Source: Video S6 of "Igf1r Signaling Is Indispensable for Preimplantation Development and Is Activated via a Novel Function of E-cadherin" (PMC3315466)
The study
The authors replace the mouse cell-adhesion gene E-cadherin with chimeric cadherins, and study preimplantation development and signalling through the insulin-like growth factor I receptor (Igf1r). The NcEc chimera joins the extracellular domain of N-cadherin to the transmembrane and intracellular part of E-cadherin, and is expressed from the E-cadherin locus.

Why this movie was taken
It is one of several treatment movies; here the culture medium contains 100 ng/ml Igf1, a ligand of Igf1r. Living mouse embryos, isolated at embryonic day 2.5, are filmed in drops of KSOM medium at 37°C. Images were taken every 15 min for 24 h. It is a greyscale movie with no fluorescent marker. One field is shown; printed labels mark, from left to right, ki/+ (one NcEc copy), +/+ (wild type) and NcEc ki/ki (two NcEc copies). Label colours do not report a marker. Other embryos, partly in view, are unlabelled. No clock or scale bar is visible.

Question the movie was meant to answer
How do embryos of each genotype develop over a day in culture with added Igf1, and do they differ?

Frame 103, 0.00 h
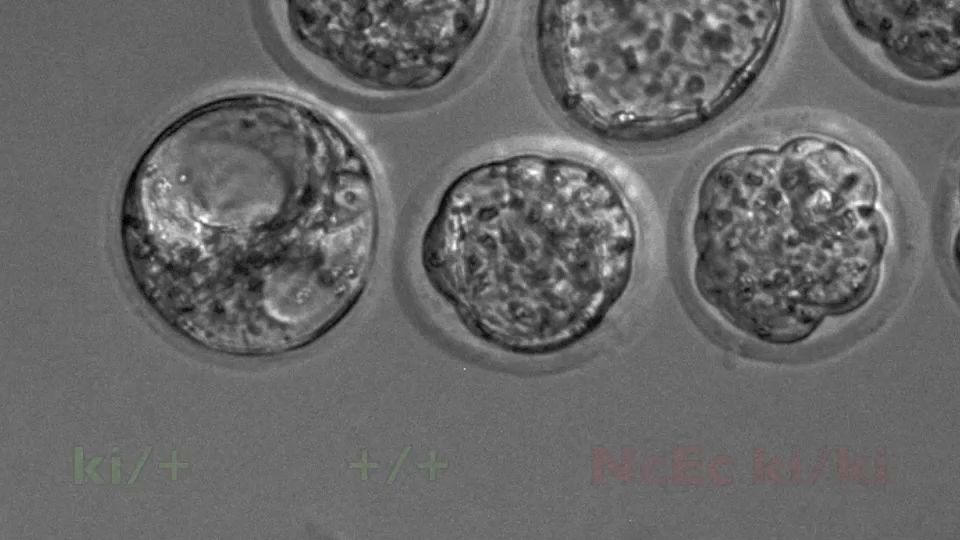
These are preimplantation mouse embryos, each a ball of blastomeres inside its zona pellucida. Normally, E-cadherin joins blastomeres at the 8-cell stage and flattens them against each other (compaction). The outer cells then polarise, seal with tight junctions and become trophectoderm, a transporting epithelium. Its Na+/K+-ATPase builds an ion gradient, water follows, and a blastocoel opens beside the inner cell mass (PMC3617173). In NcEc ki/ki embryos, cells must adhere through the N-cadherin ectodomain while keeping E-cadherin's cytoplasmic, catenin-binding tail. The experiment therefore asks whether the E-cadherin ectodomain does more than adhesion, perhaps supporting Igf1r signalling, and whether extra Igf1 ligand can make up for its loss.

The embryos start out of step. The ki/+ embryo is already accumulating fluid: clear, rounded spaces lie among its cells, and it nearly fills its zona. The wild type is compacted, its cell borders merged into a mostly smooth outline. It has no single large cavity, but pale crescents beneath its outer cells could be first fluid, so it may be a late morula or a blastocyst just beginning to cavitate. The ki/ki embryo has no clear cavity, and its surface cells bulge as separate lobes with notches between them, leaving a wide space under the zona. That could mean weaker compaction, a younger stage, or cells rounding for division; one frame cannot separate these, and each genotype has one labelled embryo.

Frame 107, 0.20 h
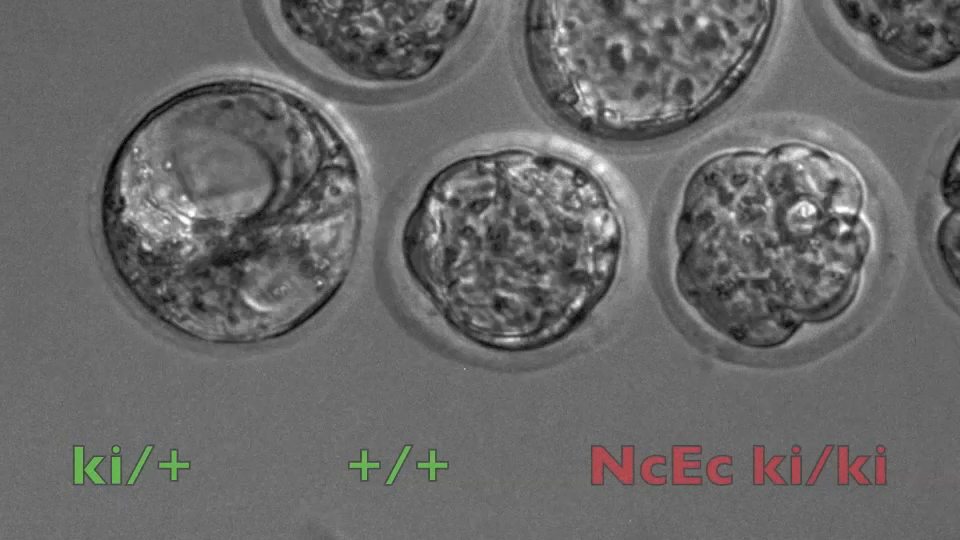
Little develops over this short interval, and none of the three embryos clearly changes stage. In the ki/+ embryo the fluid spaces persist without measurable growth of the whole embryo. The largest space looks more sharply bounded and the cells beside it have a slightly different outline, but the focal plane or embryo tilt may have shifted, so this is not evidence of faster pumping. Filling a blastocoel normally takes hours, because ion transport and the water that follows must outpace leakage through the young epithelium.

The wild type stays compacted, but a pale zone beneath its outer cells now stands out along one edge. This is probably early fluid trapped under the first trophectoderm, although focus could also sharpen it. The ki/ki embryo keeps the same lobes and notches, so they are not a momentary shape change, although this is too short to rule out division or a younger stage. A small, round, refractile body near its notched surface is now clearer; a vacuole, a fluid pocket or a cell fragment are all possible. Any response to Igf1 cannot yet be judged.

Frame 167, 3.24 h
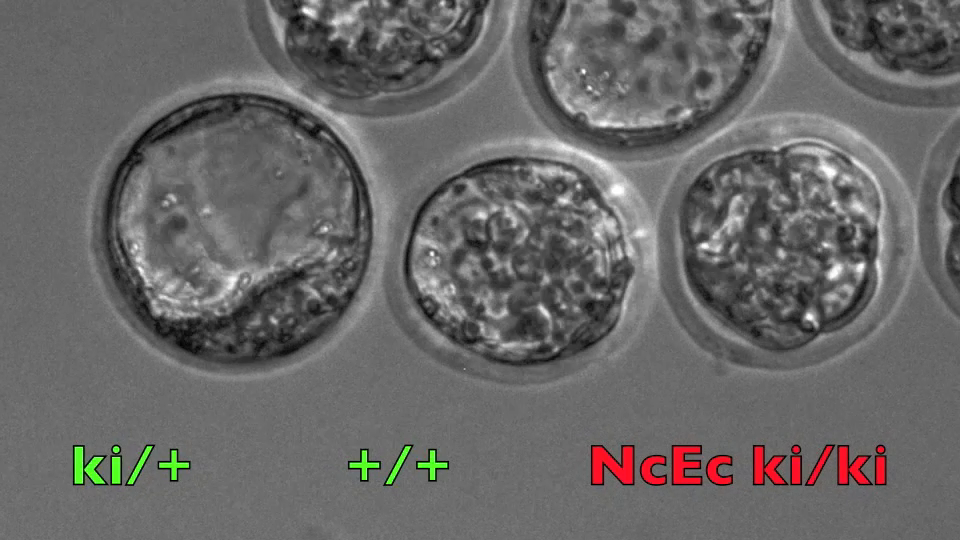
The ki/+ embryo has become an expanded blastocyst. Its main cavity widens, the smaller space beside the dense cells disappears by about 2 h, and the cell-rich strands that divided the interior give way to one large blastocoel, though faint folds still cross it. Fluid pockets probably merged as trophectoderm pumping continued, although some rotation may contribute. Expansion is not smooth: the embryo grows by about 5% in diameter, loses it again within one imaging interval at 1.97 h, and regains most of it by 3.24 h. A step loss followed by slow refilling suggests a small leak or wall contraction, roughly as the pockets join. The outer cells now form a thin wall, and a compact mass at one side is probably the inner cell mass.

The wild type becomes rounder and about 5% wider, and pale pockets persist beneath its outer cells, so it is probably starting to cavitate even though no single large cavity is distinct.

The ki/ki lobes persist past 2.7 h, too long for one round of mitotic rounding to explain easily, and then the outline smooths. From about 3.0 h bright, irregular clefts appear inside, perhaps from cell rearrangement, early fluid or a shift in view. The earlier refractile body is no longer visible. Adhesion is clearly not absent, but no blastocoel has formed.

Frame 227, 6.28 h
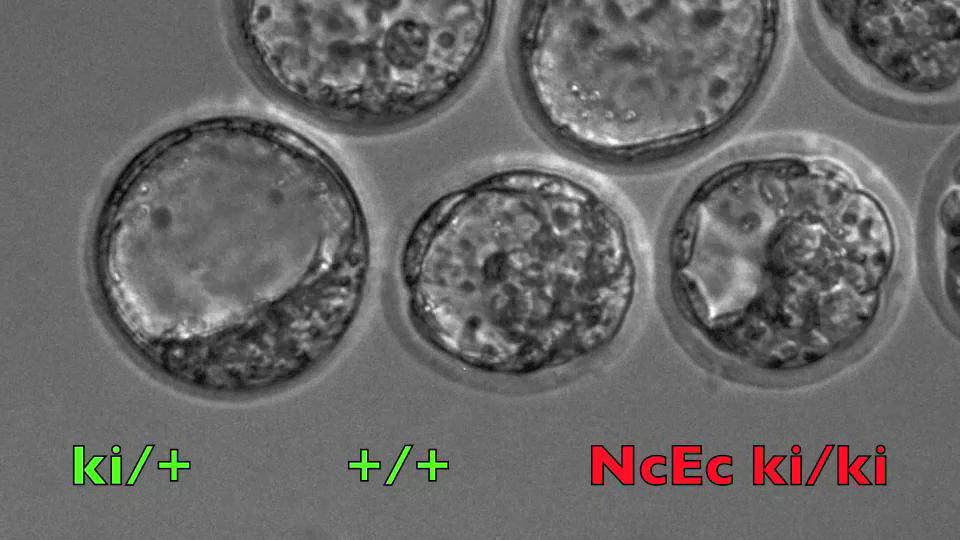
The wild type abruptly loses fluid and then refills. Between 3.75 and 4.25 h it shrinks by roughly 15% in diameter and its outer cells bulge as lobes, then over about two hours it swells and smooths almost to its former size. This fast loss and slow recovery fits a brief leak through young trophectoderm junctions, perhaps during cell division, followed by renewed pumping. A solid morula would not deflate this way, so the pale pockets seen before probably did hold fluid. It now has a paler, probably fluid-filled side and a denser cell mass.

The ki/ki embryo opens a clear cavity by about 3.5 h, which persists and enlarges. Its cells can therefore trap fluid, although the angular cavity and lobed wall suggest low pressure or an uneven epithelium.

The ki/+ blastocyst contracts by about 5% in diameter at 4.25 h and recovers by 6 h; a curved fold or septum across its blastocoel disappears. Without untreated embryos here, none of this can be credited to Igf1.

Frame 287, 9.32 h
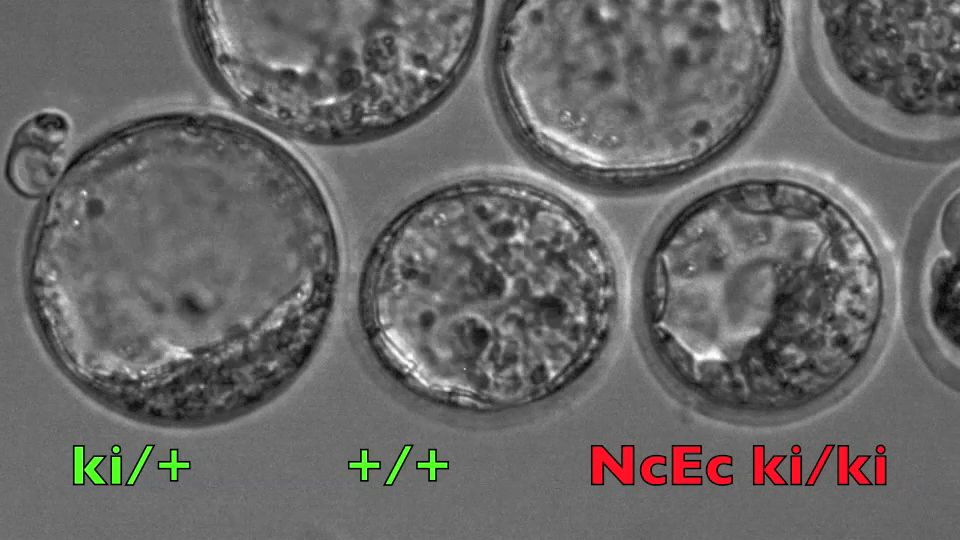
All three embryos now retain fluid faster than they lose it, and the ki/ki embryo has reached a recognisable blastocyst stage. Its cavity widens, its lobed outer wall smooths and stretches into thin cells against the zona, and the dense cells gather at one side, probably as inner cell mass. Faint polygons across the cavity are probably wall cells seen face-on. The N-cadherin ectodomain can therefore support a fluid-holding epithelium here, which weakens my low-pressure reading at 6.28 h. Whether added Igf1 made this possible cannot be judged without untreated ki/ki embryos.

The wild type grows by about 10% in diameter, loses its lobes and nearly fills its zona, so its seal has held since the collapse. Its cell mass probably overlies the cavity in this view.

The ki/+ blastocyst expands similarly and its zona thins. From 7.29 h a small projection appears outside the zona and swells into rounded vesicles, probably trophectoderm pushed through a narrow gap as hatching begins.

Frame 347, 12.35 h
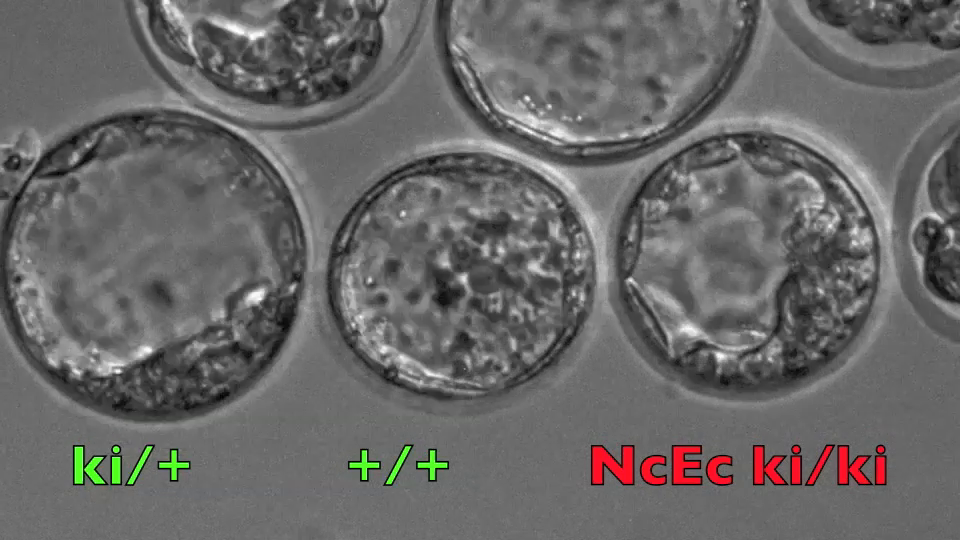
The ki/ki embryo keeps expanding: its diameter rises by roughly 13% over three hours, without a visible collapse, to about the wild type's size. Its blastocoel widens steadily and the presumed inner cell mass is confined to one side. Polygonal outlines across the cavity become larger and clearer, as expected if face-on trophectoderm cells are being stretched, although focus may contribute. From 11.85 h, rounded lobes stand out at the cell mass's edge; these could be dividing, rearranging or damaged cells. The NcEc junctions are evidently holding fluid.

The other two labelled embryos each lose a little fluid and regain it. The ki/+ blastocyst drops by about 5% in diameter at 10.58 h and the wild type by about 7% at 10.84 h, each within one imaging interval, or very roughly 15% and 20% of volume. The wild type's wall thickens and its cells crowd, and both embryos are near their earlier size again by about 12 h. Small leaks or wall contractions therefore interrupt growth even with E-cadherin present.

The ki/+ projection, partly beyond the edge of the field, changes between ragged vesicles and a rounded body without clearly growing, so it may be a trophectoderm bleb rather than advancing hatching. Wall cells beside it thicken inward from about 11 h.

An unlabelled blastocyst shrinks from its zona between 11.85 and 12.35 h, so sudden fluid loss is not confined to one embryo.

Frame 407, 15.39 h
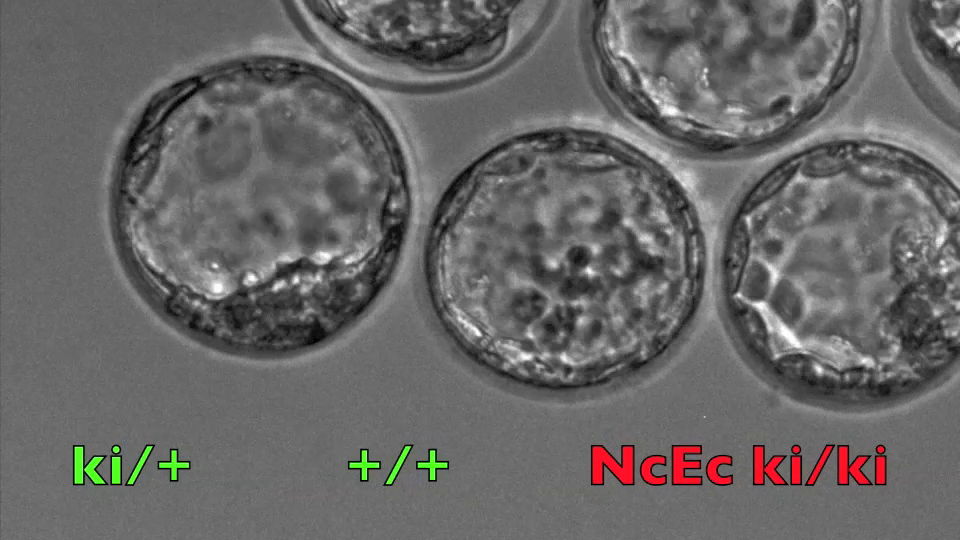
The ki/+ and ki/ki blastocysts each lose fluid abruptly and then refill, so neither seal is permanent, but pumping survives in both. The ki/ki embryo goes first: by about 13.0 h its diameter has fallen by roughly 10%, its wall pulls off the zona and its cells thicken into a beaded row. The wall flattens again by about 14.2 h and the embryo regains its earlier size by about 15 h, so the leak was small or quickly resealed. At 15.39 h two rounded wall cells sit side by side where about 14.8 h showed mainly one, possibly a division.

The ki/+ embryo loses about 15% of its diameter between 13.87 and 14.38 h, then nearly refills its zona within an hour. Its outside vesicles, back in full view, had swollen beforehand. They vanish with this collapse, leaving thick cells at that site, as if trophectoderm had been pulled back inside, though detachment is possible.

The wild type expands by roughly 5% with only a slight dip near 13.5 h. Collapse therefore does not track NcEc dose: this wild type leaked earlier.

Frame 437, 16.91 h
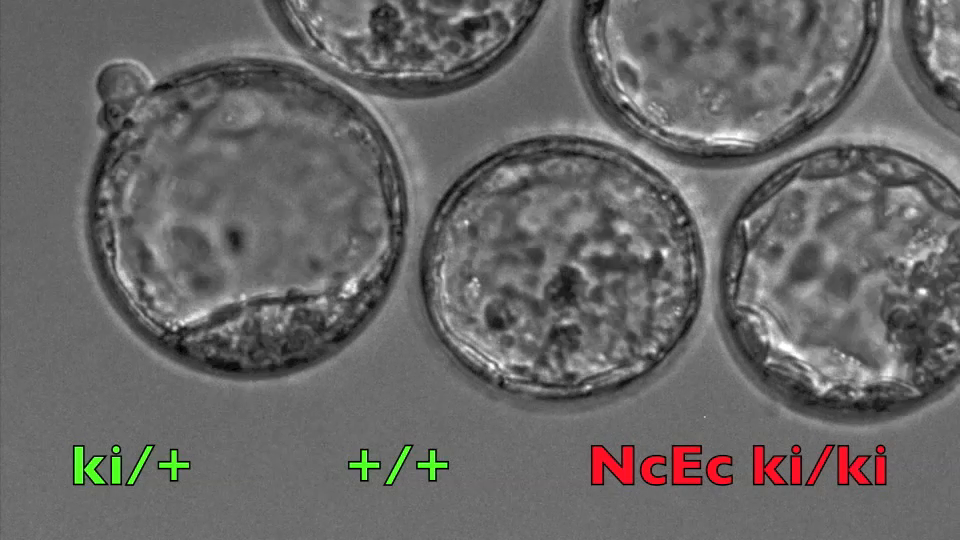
The ki/+ blastocyst is pumping its cavity back up and pushing trophectoderm out of the zona again. It gains about 6% in diameter, passing its size at 15.39 h. From 15.65-15.90 h a small bulge appears where the earlier vesicles were, then swells steadily, with a second lobe at its base by 16.91 h. A projection that vanishes on collapse and returns on refilling is probably driven by blastocoel pressure through a fixed gap in the zona. This favours herniation or early hatching over the isolated bleb I suggested at 12.35 h, though detachment and regrowth remain possible. The inner cell mass flattens into a smoother-surfaced cap, probably under the same pressure.

The ki/ki embryo grows by roughly 4% without collapsing. Its paired rounded wall cells are lost from the edge and the wall there thins, as if they flattened back into the epithelium.

The wild type ends little larger, but not because it was idle: it loses about 6% in diameter within one imaging interval at 16.0 h, its cells crowding together, and refills by about 16.8 h, another small leak or contraction. An unlabelled blastocyst refills its zona by about 16.15 h, so re-expansion is common here.

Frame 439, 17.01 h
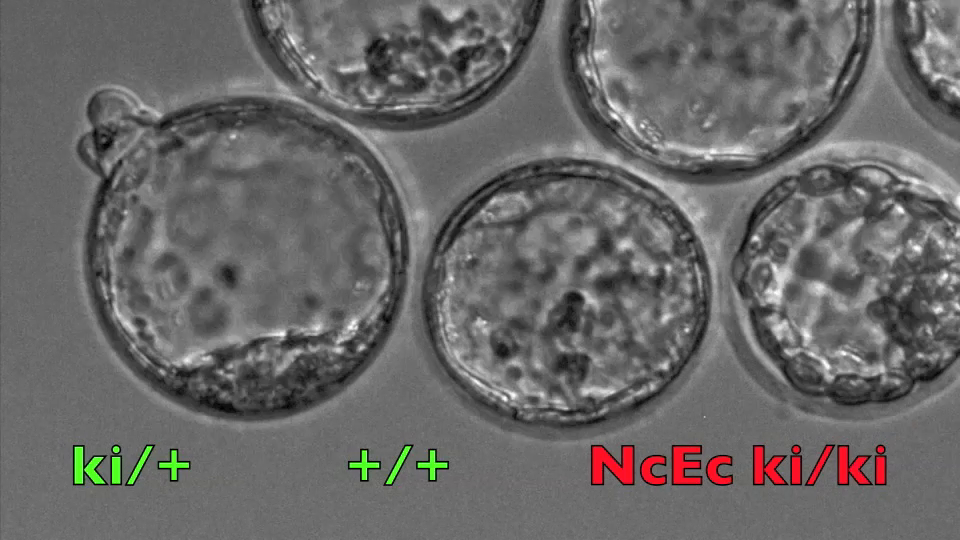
The ki/ki embryo suddenly loses blastocoel fluid for the second time. Its visible diameter falls by roughly 12% within about one imaging interval, and its wall peels away from a zona that keeps nearly its earlier size. Pumping slows or stops too gradually to explain this, so a leak through the trophectoderm is more likely, perhaps where pressure opened a junction, with active contraction possibly contributing. Released from stretch, the flattened wall cells recoil into a row of rounded, bead-like cells, and the inner cell mass looks more lobed. The ring nevertheless stays continuous around a smaller cavity, so NcEc contacts still hold the cells together even though the seal failed. A small, pale bulge on the wall facing the wild type could be a bleb or the leak site.

The ki/+ blastocyst stays inflated, and its herniated trophectoderm spreads into two clearer lobes. The wild type holds its size, so the collapse is not shared by the labelled embryos. Whether the ki/ki embryo can reseal again is not yet shown.

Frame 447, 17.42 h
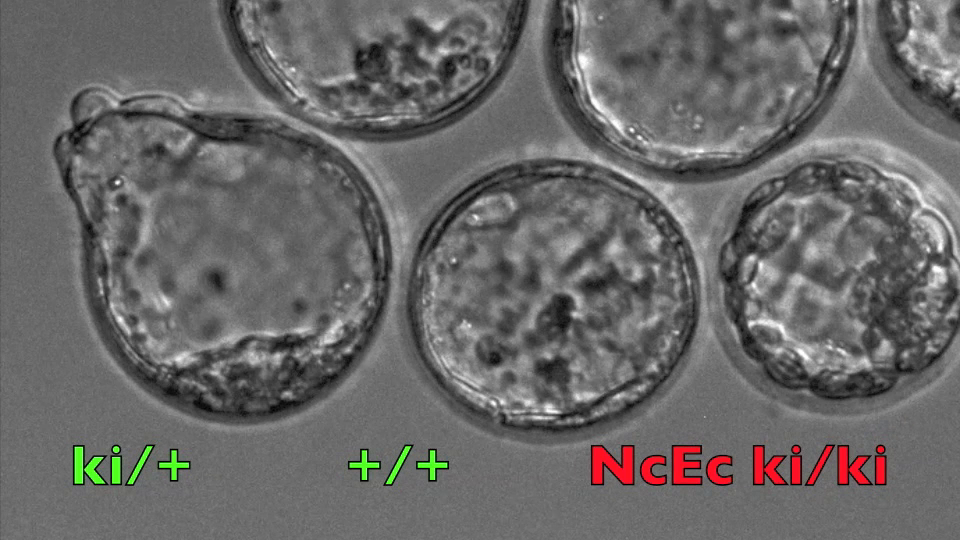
The ki/+ blastocyst breaks out of its zona, turning a herniation into open hatching. Within one imaging interval, at about 17.2 h, the narrow-necked lobes become a broad shoulder continuous with the blastocoel, giving the embryo a pear shape. Its main body narrows by roughly 6% while the cavity stays open, so fluid has probably shifted outward rather than been lost. Such a sudden step suggests that the zona tore under pressure, perhaps after local thinning by trophectoderm proteases, known from other work. The gap I called fixed at 16.91 h has therefore widened. The inner cell mass lies opposite the exit, so mural trophectoderm leads, and relieved tension may explain its slightly thicker cap.

The ki/ki embryo stays collapsed with a persistent cavity. Its wall cells remain rounded and connected, and a large clear bleb now stands out beside the inner cell mass; it has not begun to refill. The wild type holds its size inside its zona.

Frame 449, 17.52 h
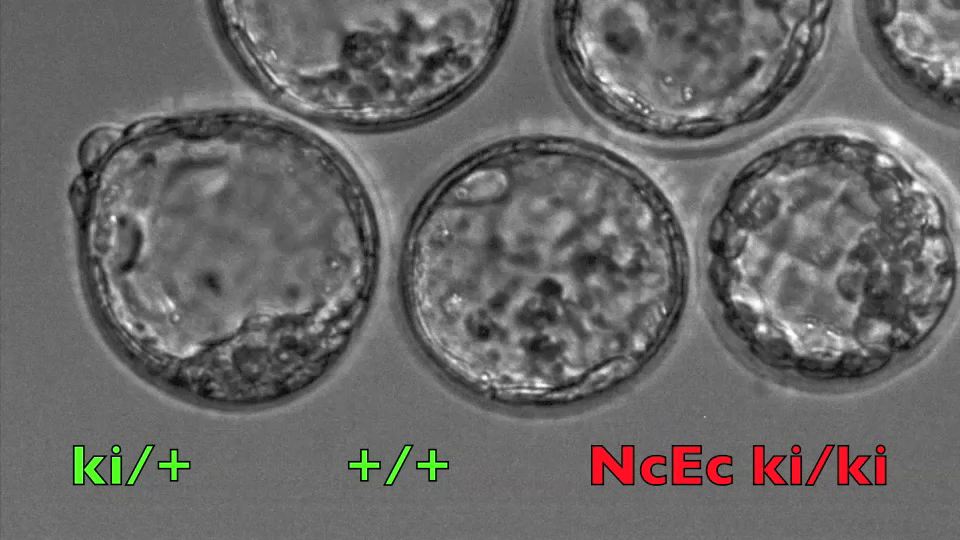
The ki/+ blastocyst loses fluid and pulls back its broad hatching shoulder within one imaging interval. The area of its whole outline, shoulder included, falls by about 11%, or very roughly 15% of its volume, so this is a partial collapse. Its outline is round again, with only small vesicles left outside. A thickened cell bulges inward near the exit and the inner cell mass stands taller, as expected when tension falls and trophectoderm is drawn back in. A loss of pressure could retract the shoulder even through an opened zona, so the retraction does not show whether the zona tore at 17.42 h or was only stretched.

The ki/ki embryo may be starting to refill. Its beaded wall smooths and moves closer to the zona, and the clear bleb is no longer visible, but its diameter hardly changes, so resealing is possible but not yet proven.

The unlabelled blastocyst between the wild type and ki/ki embryos now peels from its zona and its wall thickens, another sudden fluid loss. The wild type holds its size.

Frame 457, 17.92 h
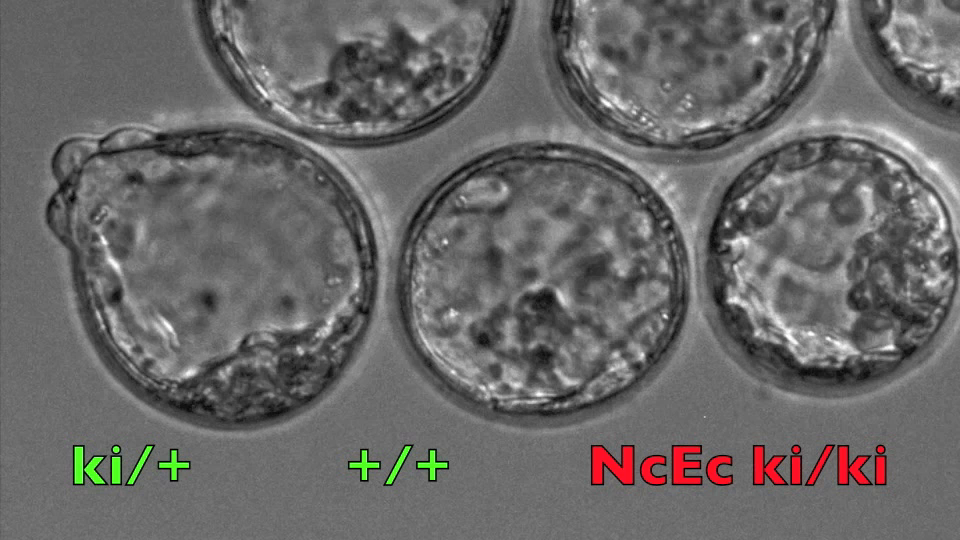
The ki/+ blastocyst pushes back toward its exit within one imaging interval, at about 17.75 h. Blastocoel and trophectoderm taper into the vesicle-bearing corner, and the thick cell that bulged inward there gives way to a taut, thin wall. Its outline area rises by about 5%, a little under half of what was lost at 17.52 h, so quick resealing and repumping probably restore this shape, perhaps helped by relaxation of contracted wall cells. Its return supports a lasting weak spot or opening in the zona, so the retraction was only a temporary setback. A tilt of the embryo could exaggerate the change, and the body is still mostly enclosed.

The ki/ki embryo makes resealing more convincing: its cavity clears and widens, and much of its beaded wall flattens against the zona, although some rounded cells remain. Its overall diameter barely rises, so refilling is first stretching the epithelium back out. NcEc junctions have therefore probably recovered from a second leak.

The wild type holds its size, with no collapse or hatching.

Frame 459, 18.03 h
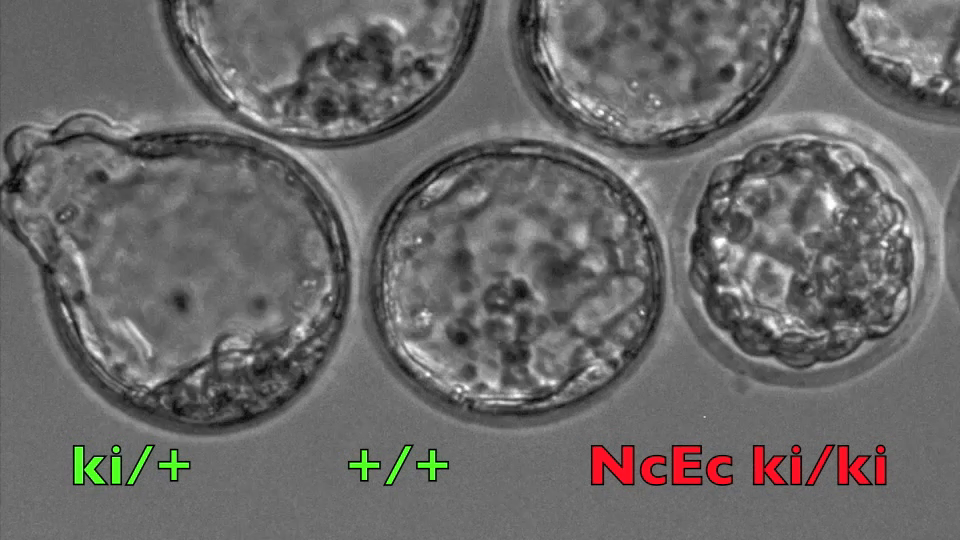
The ki/ki embryo loses blastocoel fluid for a third time, before it had fully recovered from the second leak. Within about one imaging interval its diameter falls by roughly 10%, which for a near-sphere means about a quarter of its volume. The wall pulls away from the zona all round and its flattened cells recoil into rounded beads. My resealing reading at 17.92 h was therefore too confident: any seal was short-lived. Probably the same weak junction reopened as pressure rose, although wall contraction could contribute. The cells stay joined around a smaller cavity, so adhesion persists while the barrier fails.

The ki/+ blastocyst pushes further through its exit: the taper widens into a shoulder continuous with the blastocoel, with cells lining it. The main body stays inflated, supporting renewed hatching through a widening gap, though 17.52 h showed this can reverse.

The wild type holds its size. Repeated leakage in one ki/ki embryo cannot yet be assigned to genotype or Igf1.

